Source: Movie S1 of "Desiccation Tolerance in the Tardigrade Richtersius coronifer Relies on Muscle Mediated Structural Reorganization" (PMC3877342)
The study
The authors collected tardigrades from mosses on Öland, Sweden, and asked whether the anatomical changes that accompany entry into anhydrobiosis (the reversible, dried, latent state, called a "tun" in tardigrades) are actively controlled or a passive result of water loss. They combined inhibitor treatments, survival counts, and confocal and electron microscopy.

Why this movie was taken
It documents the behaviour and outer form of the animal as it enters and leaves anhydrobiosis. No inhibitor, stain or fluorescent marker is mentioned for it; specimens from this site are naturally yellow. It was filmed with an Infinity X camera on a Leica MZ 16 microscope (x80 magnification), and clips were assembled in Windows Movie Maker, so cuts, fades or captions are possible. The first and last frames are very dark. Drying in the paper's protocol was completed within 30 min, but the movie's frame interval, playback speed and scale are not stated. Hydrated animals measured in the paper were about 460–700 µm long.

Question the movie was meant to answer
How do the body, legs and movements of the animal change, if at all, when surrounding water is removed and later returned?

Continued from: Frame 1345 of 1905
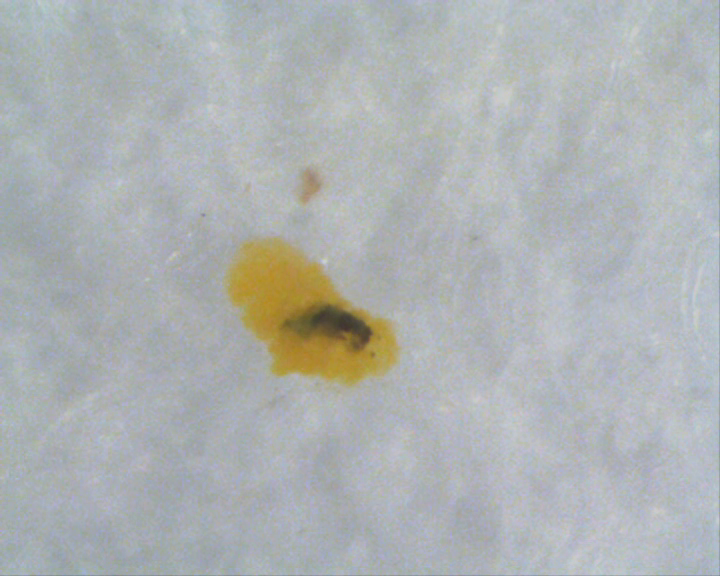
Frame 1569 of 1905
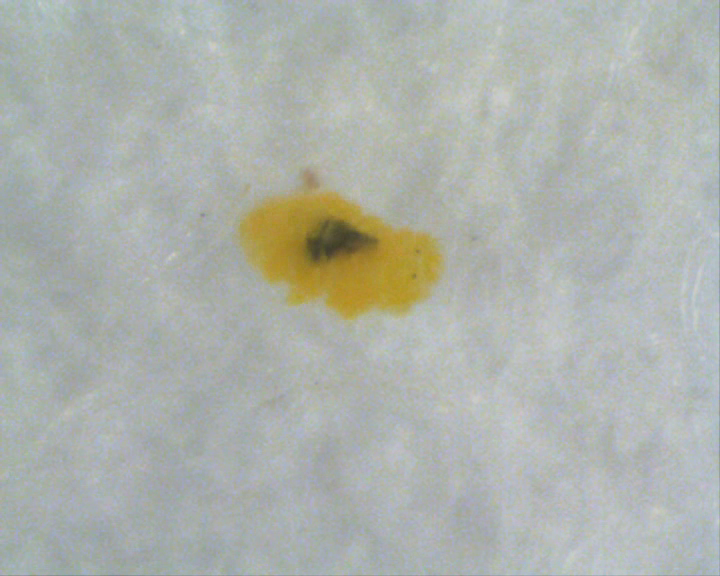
The rehydrating tardigrade has probably regained muscle control: after stretching slowly in place, it narrows and broadens its rear, turns its head end to one side and then back, rolls, and shifts toward the reference particle, partly covering it. Water uptake alone can unfold the trunk, but it does not readily explain a swing that reverses. Longitudinal and leg muscles are probably pulling against a refilled body cavity. The particle stays put, but it may simply be stuck to the substrate, so moving water could have helped with the displacement.

The two probable eyespots now sit clear of the gut mass across the rounded end, which strengthens the case that this end is the head. The gut contents have drawn away from them and become a compact wedge, consistent with the front of the body unfolding, plus the roll. Blunt lobes along one flank become more distinct, probably legs being pushed out, but no clear stepping is resolved.

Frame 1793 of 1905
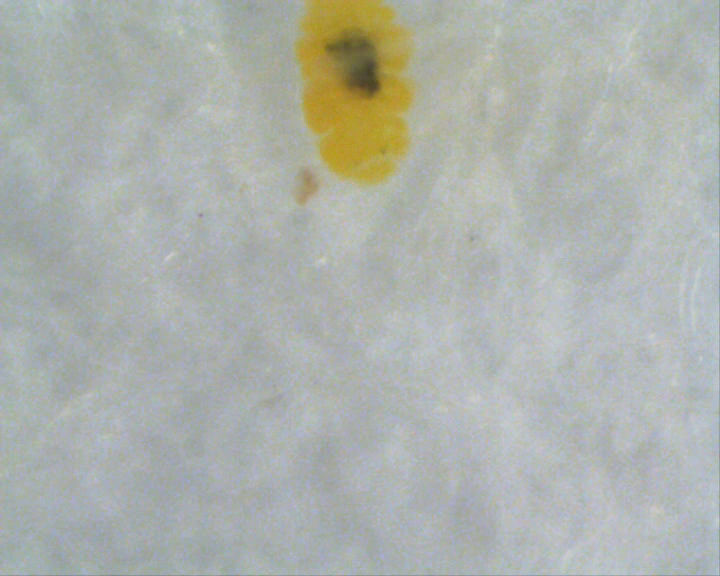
The rehydrated tardigrade is now working its muscles vigorously: its head end, marked by the paired eyespots, swings to one side, back, and over again before the trunk turns lengthwise. Swelling alone would not produce such reversals. Longitudinal muscles on opposite sides are probably contracting in turn against a cavity with enough fluid to push the body back out.

The animal also passes over the reference particle and leaves it behind, travelling sideways and then tail-first, before its head end comes partway back. That is not ordinary forward walking, so the claws probably have little grip and moving water may help carry it; the particle, probably stuck to the substrate, does not rule that out.

Rounded lobes now line both flanks, separated by furrows, so the trunk is probably being seen from above or below. Some are probably legs or leg bases, but no claws or stepping are resolved. The rear lies out of view at the end, so full re-extension cannot be judged then.

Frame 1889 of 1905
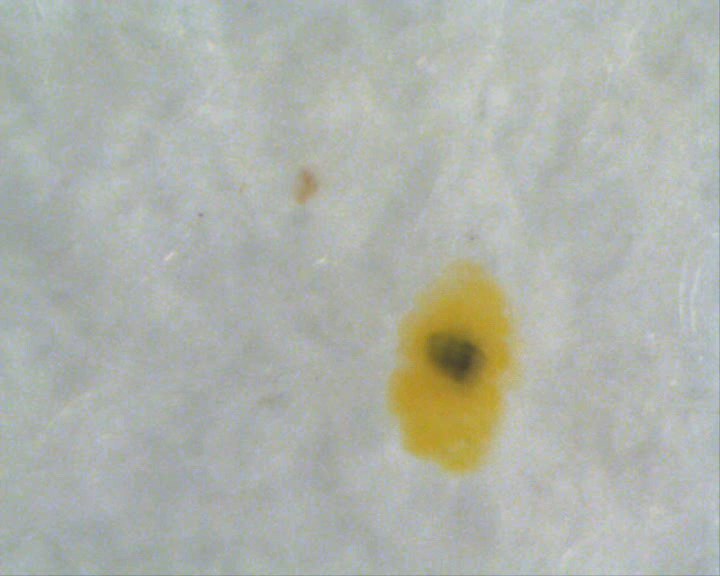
The rehydrated tardigrade now brings its whole body into view and repeatedly lengthens and shortens. It travels back past the particle with the probable eyespot end leading, then largely stops advancing. At its longest it is slim and furrowed, with a tapered rear, and twice it becomes shorter and broader. Longitudinal muscles are probably shortening the trunk against a nearly constant volume of cavity fluid, which pushes it back out when they relax, though rolling or tilting out of focus exaggerates some of the change. The gut contents also lengthen and compact, so the internal tissues move with the wall.

Once, as it passes the particle, the animal briefly rolls so that separate pointed projections stand out along one flank, from near the head back to beside the gut. They are probably legs seen from the side, extended beyond the body outline, the clearest legs so far.

The reversal of travel argues against the steady drift I considered earlier, but swirling water could still help carry the animal, since no stepping is resolved. The short form at the end is therefore probably a passing posture, not a return to the tun. Visible movement and extensibility have recovered; coordinated walking and long-term survival have not been shown.

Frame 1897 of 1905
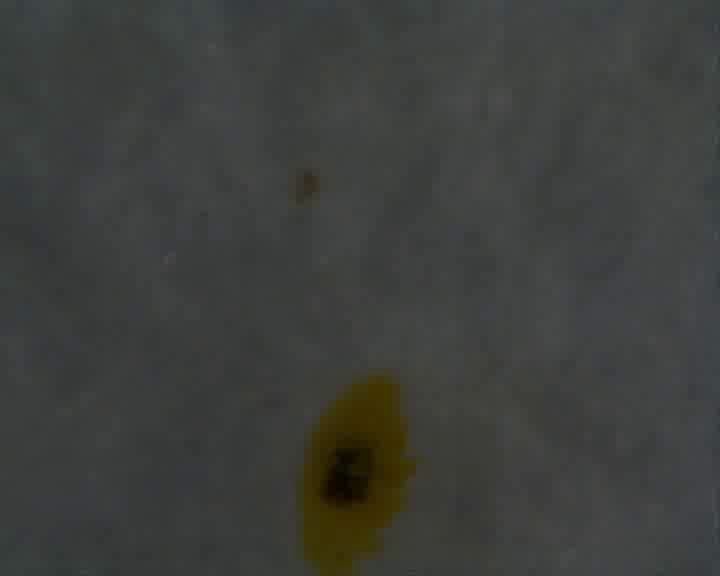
The rehydrated tardigrade is on the move again, sliding more than half a body length farther from the stationary particle, so the halt I described last time was only a pause. It swings its long axis to one side and partly back, while the notched, lobed outline gives way first to a broad lozenge and then to a slimmer, longer one. Longitudinal muscles are probably bending and releasing the trunk against the refilled cavity, with some roll adding to the change in width.

A small stub now juts from one flank beside the gut region. It is probably a leg, pushed out by cavity fluid as its retractor muscles relax, though a single blunt point in a fading clip shows no claws or stroke. The glide is large for so little visible leg work, so moving water may still carry the animal. One end is leaving view, so its full length is unknown, and the fade makes the darker gut uninformative.

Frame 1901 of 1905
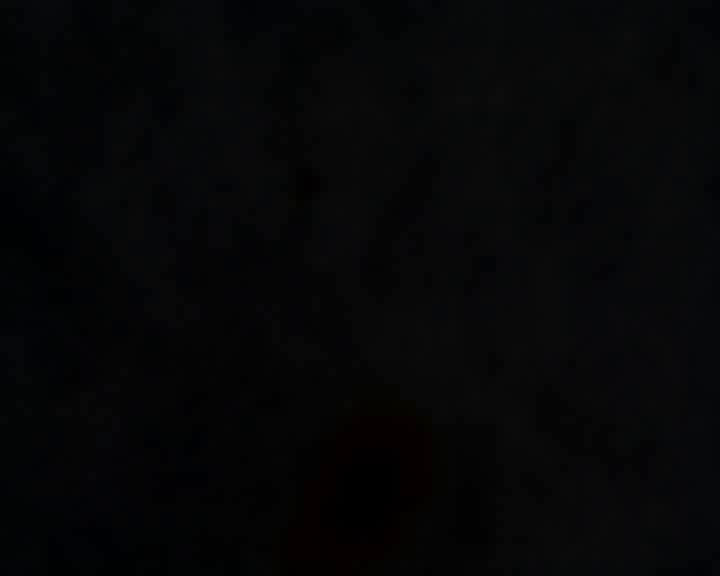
The rehydrated tardigrade cannot be followed any further as the clip goes dark. Its body seems to have shifted slightly again while the particle stays in place, which would fit continued movement or drift, but the near-black, blocky image leaves its edges too uncertain to say whether it turned. The stub I took for a leg can no longer be made out, which does not show that it was withdrawn.

Across the movie, an animal moved repeatedly while tucking in, a dry tun was shown in a still view, and that tun swelled before any clear movement returned and then bent and lengthened again. That sequence suggests that muscle contributed to tun formation and that water refilled the body before movement resumed. The drying and rehydrating clips may not show the same individual. Without inhibitors, the movie alone cannot show that contraction was required.

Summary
A tardigrade moves by shortening longitudinal and leg muscles against pressurised cavity fluid, which re-extends the body. Frame interval is unknown, so times are frame numbers. In the hydrated stage (117–329), the animal bent, stretched and folded reversibly, with a full stretch shortly before the clip ended. After a cut captioned "10 minutes later" (421), it was already compact. While "tucking in" (to 877), it lengthened and shortened in furrowed cycles whose longest reach declined, then grew quiet with an indented flank. Muscles probably did much of the shortening, while water loss helped keep the body short. The tun (897–1073) is shown as one held picture, angular and ridged; it may be another individual or another magnification. After water was added, it swelled in length and width before clear movement returned (by 1121), then grew mainly in length, its gut contents stretching with the wall (1345), to about 1.8 times tun length later. Osmotic water entry probably restored the fluid skeleton. A reversing head swing appeared before 1569, and vigorous swings and length cycles followed to 1889. The final fade (1901) shows little more.

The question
The movie answers this partly. As water leaves, the body changes from a bending, extensible form (125–329) to a short, furrowed one (557–877), and movements continue until late in that stage. The dry tun is compact and ridged, but a still view cannot show whether it moved. When water returns, the body swells and lengthens (1121–1345), and later bends and travels (1569–1897). Body form and movement therefore change clearly, and the tun stage is reversible in the animal that was rewetted. The legs are poorly answered: none projects clearly from the tun, and after rehydration flank lobes, a brief side view with pointed projections (1837) and a late stub are probably legs, but neither withdrawal nor stepping is resolved. Much of the first contraction falls within a cut. Movement during tucking supports muscle involvement but does not show that it is required.

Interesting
1. The partly formed tun re-extends several times before settling, and each later reach is no more than about nine tenths of the first (441–785). The animal may be adjusting its folding, or attempting to escape, until fluid pressure fails. I am fairly sure of the cycles and their decline, unsure of their purpose. Timed side-view filming with body-water measurements, with and without muscle inhibitors, could test this.

2. Rehydration appears to have two phases: the tun first gains about a sixth in both length and width (by 1121), then lengthens by about a third at nearly constant width (1345), with the rear a broad, pale lobe while the eyespot end stays narrow. Filling may come first and unfolding of the telescoped trunk second, perhaps unevenly along the body. The measurements are fairly sure, the explanation less so, since curvature and depth are unseen. Tracer uptake and volume imaging in several animals could test it.

3. The animal is rewetted with a dense gut mass that survives drying as a coherent block, then elongates and recoils with the trunk (1121–1889). Retained food might affect packing or recovery. In repeated drying of this species, dark guts were more common among animals at later cycles than at the first two (PMC5102368), which does not show a cause. The shape changes are fairly certain, any consequence speculative. Comparing fed and starved animals for tun shape, survival and recovery time would test it.

